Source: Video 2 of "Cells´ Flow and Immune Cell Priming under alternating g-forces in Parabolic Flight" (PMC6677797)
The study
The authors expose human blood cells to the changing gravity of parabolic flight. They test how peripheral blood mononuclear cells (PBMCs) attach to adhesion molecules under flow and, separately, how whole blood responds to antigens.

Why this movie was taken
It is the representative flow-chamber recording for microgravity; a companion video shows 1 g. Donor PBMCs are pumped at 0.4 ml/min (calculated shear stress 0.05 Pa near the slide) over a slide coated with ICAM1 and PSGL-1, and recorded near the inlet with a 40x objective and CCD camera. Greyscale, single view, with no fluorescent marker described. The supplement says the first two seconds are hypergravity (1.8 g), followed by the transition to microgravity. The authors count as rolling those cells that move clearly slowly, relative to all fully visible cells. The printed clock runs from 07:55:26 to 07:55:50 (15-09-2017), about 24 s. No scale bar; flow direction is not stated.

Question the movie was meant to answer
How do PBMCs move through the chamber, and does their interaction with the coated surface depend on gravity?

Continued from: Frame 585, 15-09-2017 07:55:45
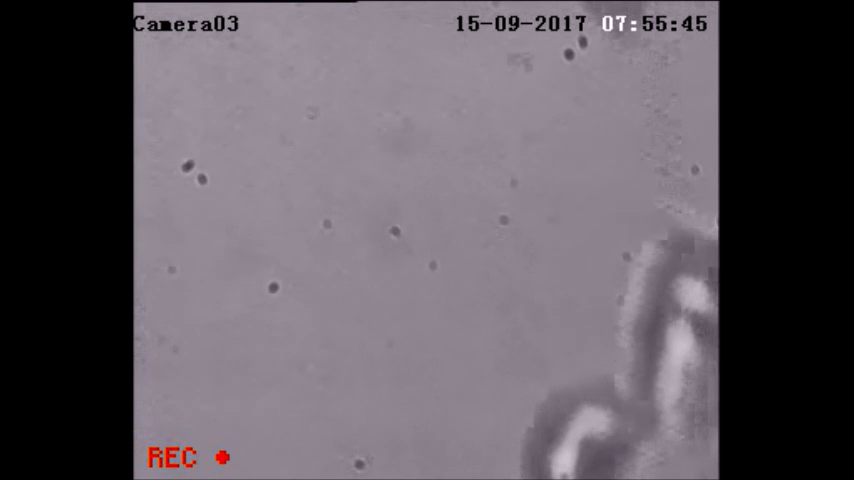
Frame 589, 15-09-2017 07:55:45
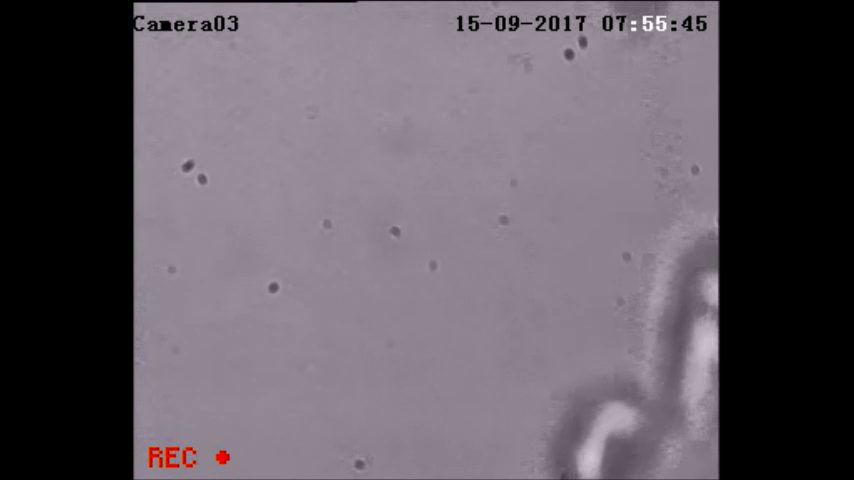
No PBMC is visibly captured, and no new one clearly enters during this very short interval, so free delivery has paused again. The last arrival leaves only a fading track. The dark blocks at the edge of the tall mass smooth into that mass's own rim, so the cell has either gone or is hidden by it; its exit is unseen rather than shown.

The large masses slide sideways together by roughly one cell diameter in about 0.13 s. If a sharp cell is about 8 µm across, the slide moves at some 60 µm/s, within the range other work counts as selectin rolling at this shear (below 125 µm/s; PMC5663538). Only movement measured against the slide can therefore separate a roller from a drifting background. Two spots beside the tall mass stay put while its halo withdraws, again as dirt in the optics would and attached cells would not. The pause is too short to indicate a microgravity effect.

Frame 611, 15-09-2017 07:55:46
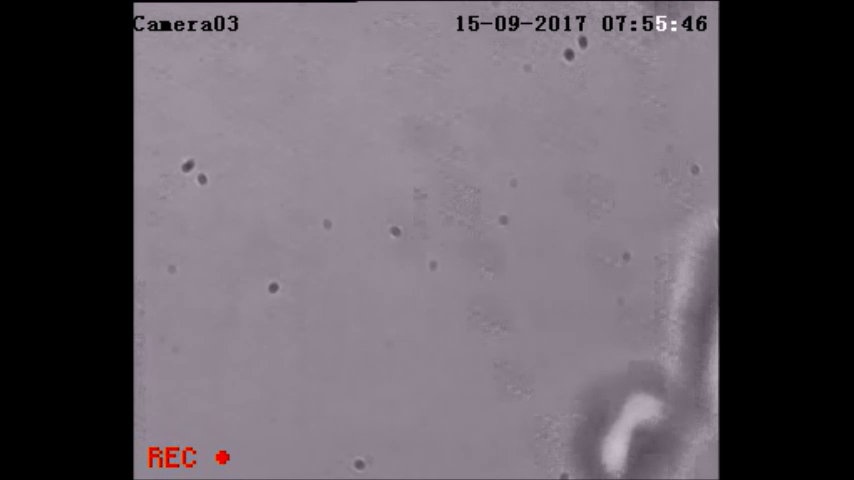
Delivery resumes after about half a second's gap: three bodies, probably PBMCs, arrive almost together, and none is visibly held. The one farthest from the large masses can be followed. It runs at very roughly 500 µm/s if a sharp cell is about 8 µm across. Its steps look long, long, then short, but the short one spans a single camera image instead of two, so its speed hardly changes. It reaches the flank of the lower mass and is gone by the current frame. No tether paused it. The other two travel toward the masses at similar speed, which may hide their exit or even a contact.

This clustered arrival, well into reported microgravity, supports patchy supply by the flow rather than steady loss of cells. The speeds again place the cells some micrometres above the ligands. The masses wobble back and forth together, like parts of the slide.

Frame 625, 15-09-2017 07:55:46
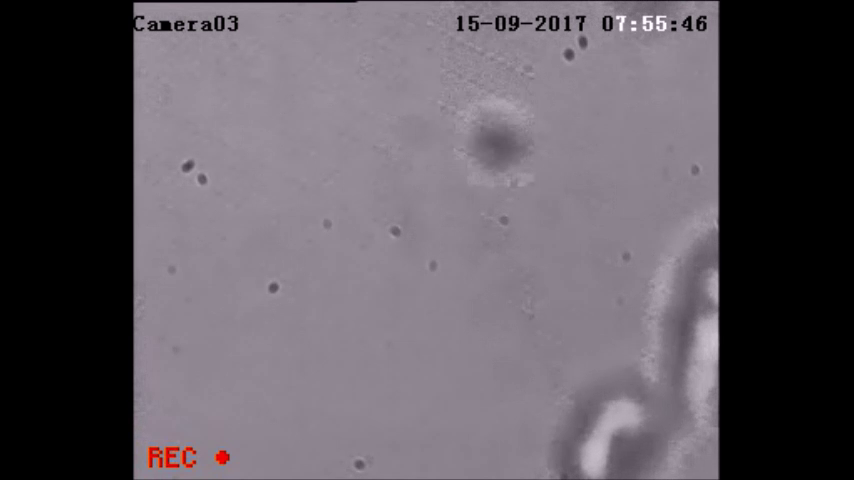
PBMC delivery continues, and the two bodies that arrive both travel freely. The first enters at the upstream edge, crosses to the flank of the lower mass and is gone by the next view, at very roughly 470 µm/s if a sharp cell is about 8 µm across.

The second, a larger, darker, strongly haloed body on nearly the same path, has advanced by about two and a half sharp-cell diameters since it appeared. That step spans a single camera image, so it too moves at about 500 µm/s, as fast as the first. It is therefore not being braked. Its size and halo suggest a bigger cell, perhaps a monocyte, a small clump, or a cell at a different height from the others. Similar haloed bodies crossed at the 31st and 44th seconds, also at full flow speed.

The slide-fixed masses wobble as before.

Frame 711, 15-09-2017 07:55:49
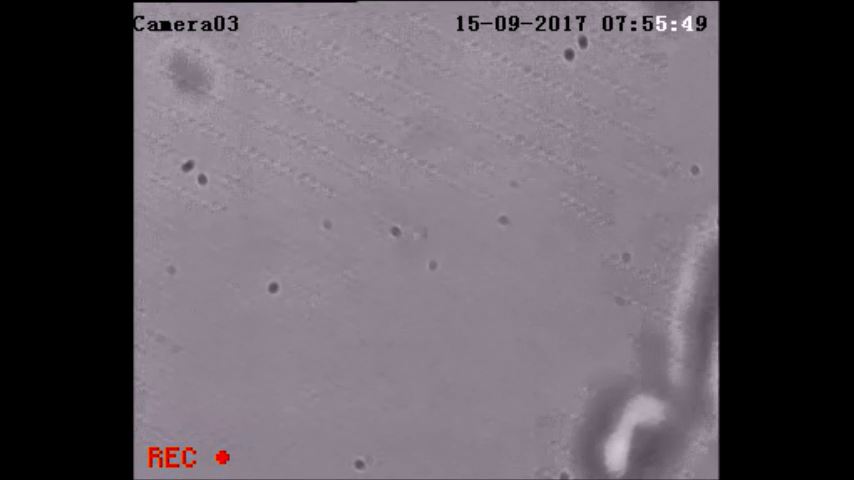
PBMCs keep arriving late in reported microgravity, about a dozen in under three seconds, and none is held. The large haloed body crosses to the lower mass and is gone within about a fifth of a second. A slower one follows it at perhaps 300 µm/s, if a sharp cell is about 8 µm across, and two more arrive together. Around the turn of the 48th second a pair travels side by side down the whole field, keeping its spacing, and another haloed body overtakes their track at more than 500 µm/s.

Different cells pass the same places beside the masses a half second apart, which could be mistaken for one cell held there, but each moves on at every step. Speeds differ by about twofold from cell to cell, as expected if they ride at different heights in the shear flow.

Traffic pauses for about half a second early in the 49th second and then resumes, with one cell ending against the flank of the masses. Up to then the cells keep much the same slant as before. The slide begins to lurch sideways at the very end.

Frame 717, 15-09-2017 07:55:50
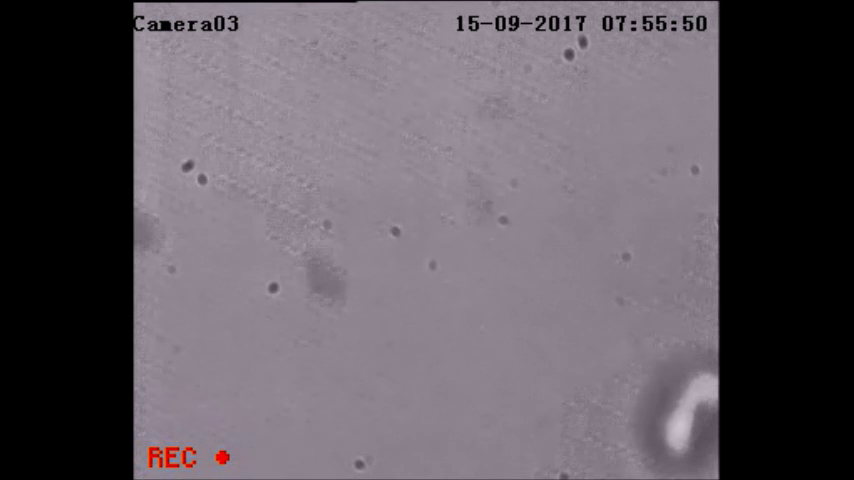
PBMCs are still being delivered as free cells at the end of the recording, some 20 seconds into the reported transition and microgravity. One dark, blurred body, probably a PBMC, travels obliquely across the upstream part of the field at very roughly 400 µm/s, if a sharp cell is about 8 µm across, and is not held. A second has just appeared at the near side edge.

The large masses slide sideways together by more than two sharp-cell diameters in a fifth of a second, carrying one almost out of view. Once this lurch is subtracted, the cell's path has the same slant as those of earlier cells, so the flow past the slide has not turned; the chamber or microscope has shifted.

No cell in these last frames is slow enough to be a roller. By itself that cannot be credited to microgravity, since low shear, weak ligand engagement and an out-of-focus slide remain possible.

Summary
PBMCs pumped past ICAM1 and PSGL-1 can bind only if they reach the slide. Elsewhere, L-selectin–PSGL-1 bonds brake leukocytes into rolling, and activated LFA-1 holds them on ICAM1. Gravity should affect delivery, because sedimentation carries cells toward the wall.

During reported hypergravity (07:55:26 to about :28), the first two cells were sharp and slow, averaging about 140 µm/s if a sharp cell is about 8 µm across, with slower stretches of 80–100 µm/s. A third was faster, about 300 µm/s. In the following transition and microgravity, passing cells were blurred and ran at roughly 260–560 µm/s. Traffic was patchy: it almost stopped from :35 to :37, then rose rather than declining.

One body broke the pattern. It arrived early in :42, stayed fixed to the moving slide for about 1.5 s, then let go at the end of :43 and was swept away.

The compact spots are dirt in the optics. The larger masses are slide-fixed and wobble with it.

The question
Largely for movement; only suggestively for gravity. The fall in slow cells after hypergravity matches the authors' statement that no rolling was detectable in microgravity. In their companion 1 g recording, the marked rollers cover about 75–245 µm/s, a range that includes the first two hypergravity cells but none of the microgravity passers I could follow. In related flights, THP-1 cells also floated faster in partial gravity, and modelled cells rode higher above the surface (PMC11791073). So lost settling is a good explanation.

It is not proven here. Hypergravity contains three clear cells, the slide goes out of focus at the same moment, and a free cell skimming the wall could be nearly as slow as a roller. Delivery and bonding cannot be separated by speed alone.

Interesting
1. *A body was held for 1.5 s in microgravity.* It moved with the slide, then accelerated to nearly free speed within about a quarter of a second. I am sure of the hold and release, but not that ligands caused it; it could be a cell snagged on a deposit. Repeat on uncoated slides, and block PSGL-1, L-selectin or LFA-1.

2. *Cells sped up after hypergravity.* Lost settling, lift away from the wall or chance could explain this. I am sure of the difference in this recording, not of its cause. Track many cells across several parabolas with depth, and add beads matched for density.

3. *PBMCs arrive in bursts.* A gap of nearly 3 s was followed by clusters at :39 and :40, more at :46, and about a dozen cells between :47 and :49. Loose clumping, pump pulses or chance are possible. I am fairly sure of uneven arrival. Record pump pressure and acceleration, and compare arrival intervals with a random model. Apparent pauses of single cells are mostly uneven video timing, and the late slant of paths is slide movement.

